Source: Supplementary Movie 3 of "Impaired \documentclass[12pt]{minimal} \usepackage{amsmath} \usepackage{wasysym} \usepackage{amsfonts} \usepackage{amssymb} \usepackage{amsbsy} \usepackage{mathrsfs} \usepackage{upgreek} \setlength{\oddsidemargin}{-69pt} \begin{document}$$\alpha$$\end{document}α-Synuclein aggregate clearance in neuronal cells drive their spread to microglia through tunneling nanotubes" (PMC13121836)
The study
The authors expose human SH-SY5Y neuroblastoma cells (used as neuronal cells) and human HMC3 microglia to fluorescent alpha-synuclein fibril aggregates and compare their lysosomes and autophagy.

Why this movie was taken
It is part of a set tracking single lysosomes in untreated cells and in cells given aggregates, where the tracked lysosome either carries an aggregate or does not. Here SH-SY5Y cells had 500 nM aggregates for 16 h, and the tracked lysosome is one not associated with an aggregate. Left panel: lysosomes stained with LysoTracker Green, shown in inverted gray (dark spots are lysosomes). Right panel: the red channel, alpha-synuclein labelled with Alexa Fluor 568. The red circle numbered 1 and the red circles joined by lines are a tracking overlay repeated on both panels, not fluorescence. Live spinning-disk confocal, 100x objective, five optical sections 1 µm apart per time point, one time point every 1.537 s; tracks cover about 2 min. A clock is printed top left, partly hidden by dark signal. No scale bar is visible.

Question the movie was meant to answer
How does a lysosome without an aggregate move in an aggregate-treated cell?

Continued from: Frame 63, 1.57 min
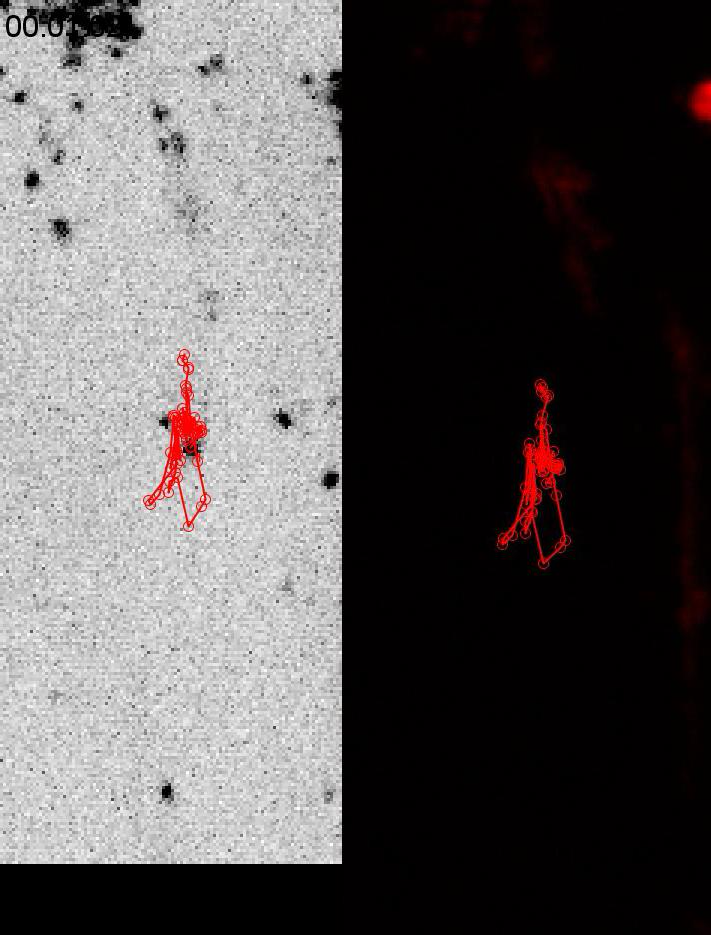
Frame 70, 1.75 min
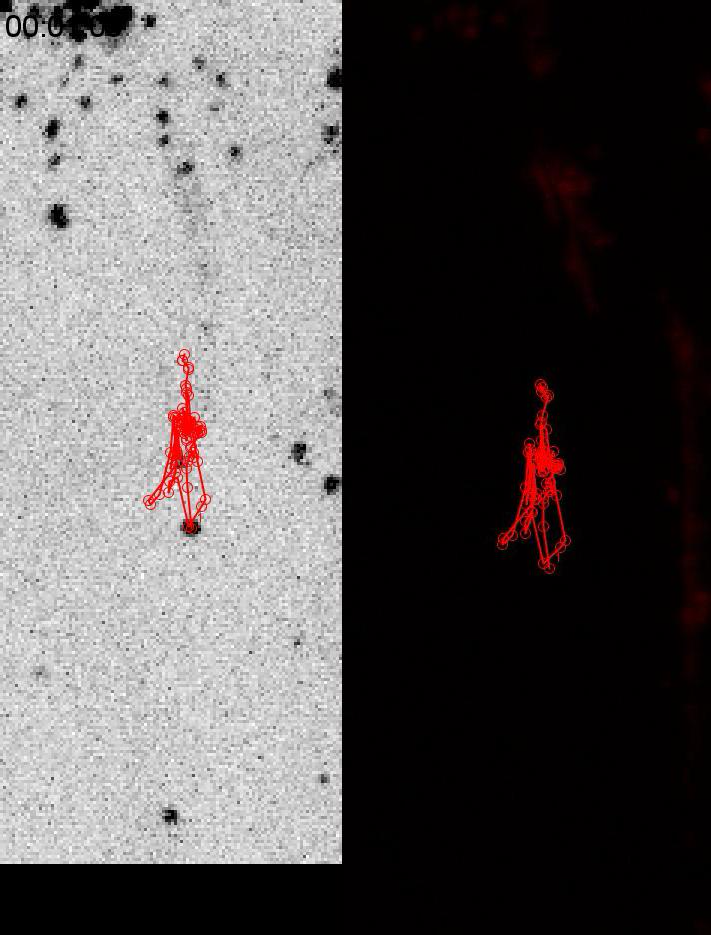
Lysosome 1 leaves its pause on a third long outward run, probably as kinesin gradually overcomes dynein or a local tether. It only creeps outward until 1.70 min, speeds up, then makes the longest step by 1.75 min, reaching almost exactly the farthest point of its second run. The route lies between that run's outward and return paths, so several microtubules, or one that flexes, may lead there. It stays strongly stained, with no distinguishable alpha-synuclein.

The lysosome travelling alongside slows to a creep and now coincides with the small alpha-synuclein spot from 1.59 to 1.75 min, so it may carry aggregate or be paired with a loaded neighbour. The long-stationary, strongly stained lysosome slides outward by about its own diameter until 1.65 min, then slips partway back. A spot of alpha-synuclein on the strand follows both movements, so this strongly stained lysosome is probably loaded too. The outermost one steps inward, then reverses outward after 1.62 min.

The bright aggregate slips out of the field by 1.67 min. Near the upper group, a small alpha-synuclein spot appears from 1.62 min at a lysosome's matching position. That lysosome then seems to travel obliquely outward with a much fainter spot, tentatively another loaded lysosome that can move.

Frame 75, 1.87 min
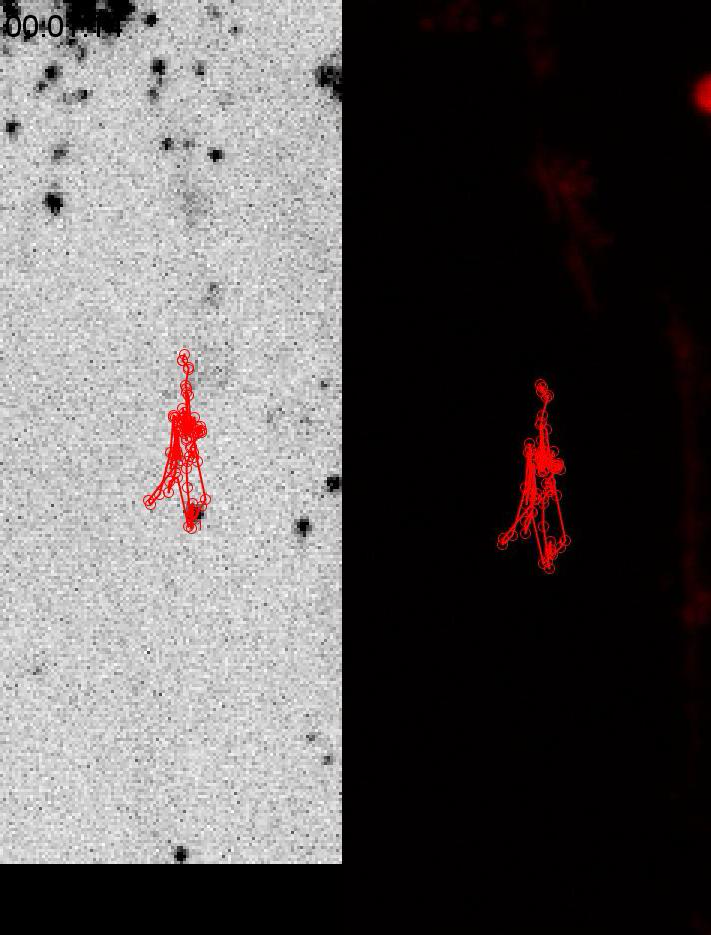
Lysosome 1 pauses again at the end of its third run, probably because opposing motors or a local tether stop it from continuing. It barely moves at first, slips inward by about its own length by 1.80 min, then recovers only part of that ground and stays nearly still. Slips like this followed its earlier runs too, so outward progress here seems to stall repeatedly without committing to a full return. It stays acidic, with no distinguishable alpha-synuclein.

The pause is again local. The lysosome alongside pauses near 1.80 min with the small alpha-synuclein spot still on it, then runs outward past its nearly stationary, strongly stained neighbour, slowing in the last step. The spot also moves outward but lags at 1.82 min and lies slightly ahead by 1.87 min. It may therefore sit in a separate, faintly stained organelle on the same path. The outermost lysosome leaves the field outward after 1.80 min, and one re-enters there at 1.87 min, perhaps the same one reversing.

The bright aggregate returns at the far edge from 1.77 min, at roughly the matching position of a lysosome cluster. It may sit in one of those lysosomes and shift with it, though the field edge hides most of that movement.

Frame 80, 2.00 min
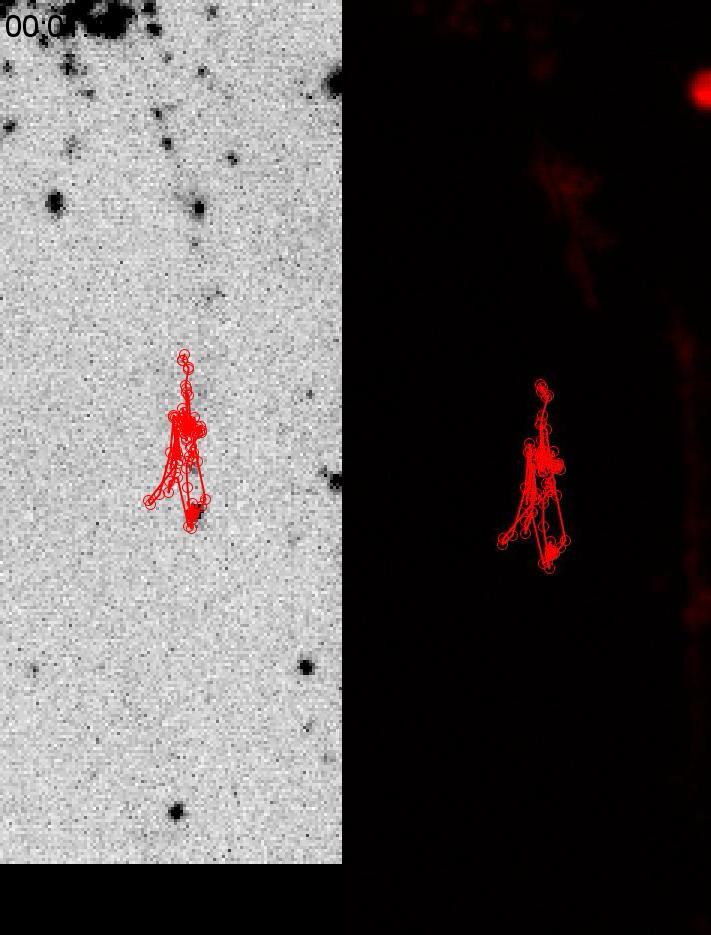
Lysosome 1 stays paused at the end of its third run, shifting by no more than its own length, so opposed motors or a local tether probably still hold it. It remains acidic, with no distinguishable alpha-synuclein.

The pause is not caused by a general loss of transport, because the lysosome that had just passed its stationary neighbour keeps running outward. It slows almost to a stop by 1.95 min, then speeds up again to 2.00 min on nearly the same line. That pattern suggests a brief obstacle or motor tug-of-war without loss of the track. The small alpha-synuclein spot stays behind, almost fixed, while this lysosome leaves it. If it is the same spot that travelled with it, the two were probably separate organelles sharing a route, though release of material from the lysosome cannot be excluded. Meanwhile the outermost lysosome travels steadily inward, fastest in the last step, probably on dynein, so traffic in the sparse region runs both ways at once.

Near the crowd, a strongly stained lysosome appears at the diffuse patch at 1.97 min and advances outward, either having jumped from the cluster behind or risen into focus. In this exposed cell, then, an aggregate-free lysosome alternates outward runs, reversals and long local pauses.

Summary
Lysosomes are acidic degradative compartments carried along microtubules by opposing dynein and kinesin motors, which let them meet and fuse with endosomes and autophagosomes. Lysosome 1 first jiggled in place. It then ran away from the crowded lysosomes (label times 0.15-0.20 min), probably outward on kinesin, and paused with small slips until 0.46 min. It backtracked, made a longer run by 0.61 min and reversed by 0.68 min. It then shuttled on a displaced, parallel path until 0.94 min. After an oblique excursion near 1.06 min it returned to its first stopping zone and stayed until 1.52 min. A third run ended by 1.75 min near the second run's farthest point, where it remained to 2.00 min. It stayed acidic throughout, while neighbours moved, paused and reversed on their own schedules, so control was local. The printed clock advances exactly 1 s per time point, unlike the stated 1.537 s. It does so in the companion movies too, so it may only count time points; if it is trusted, these times shrink by about a third.

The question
An aggregate-free lysosome in this exposed cell moves bidirectionally, in stop-and-go fashion. It makes fast, nearly straight runs lasting a few time points, separated by reversals and longer confined pauses, and ends displaced outward. The tracks at 0.46, 0.94, 1.57 and 2.00 min show this, with no distinguishable alpha-synuclein at the lysosome, although the overlay could hide a faint signal. The movie answers the descriptive question clearly for one lysosome, but only partly whether such movement is normal. In the companion movies, the one tracked untreated lysosome also alternates runs with pauses but spans about three times the distance, if the pixel scale is shared. The one tracked aggregate-associated lysosome spans about half of lysosome 1's distance. Single tracks cannot establish a difference, and absolute speed stays uncertain without a scale bar or an agreed time base.

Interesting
Lysosome 1 repeatedly paused or turned at the same zone (0.20-0.46, near 0.78 and 0.96, and 1.16-1.52 min). It may be a microtubule crossing, or a contact with endoplasmic reticulum or actin; in other cells, tethering to the endoplasmic reticulum restricts endolysosome motility [PMC8316374]. The recurrence is clear; the cause is a guess. Imaging lysosomes with labelled microtubules and endoplasmic reticulum would test it.

Alpha-synuclein-associated lysosomes in this cell behaved differently from one another. A small spot and a faintly stained lysosome moved together (0.86-1.19 min), creeping outward but reversing and running fast inward at the end. A strongly stained lysosome beside the strand stayed put for most of the movie, yet a spot followed its outward slide and partial return near 1.65 min. A third spot travelled with a running lysosome (1.59-1.80 min) but was then left behind. Loading therefore need not abolish movement or LysoTracker staining. My confidence in the first two associations is moderate, and in the third low. LAMP1 labelling, a ratiometric pH probe and simultaneous two-channel imaging would test them.

A faint alpha-synuclein patch and long strand stayed nearly fixed. The patch only partly overlaps diffuse LysoTracker signal, and no continuous row of lysosomes matches the strand. They could be fibrils on the cell surface or along a process, or background fluorescence. My confidence is low. A membrane dye, an extracellular quencher and a no-aggregate control would distinguish these.

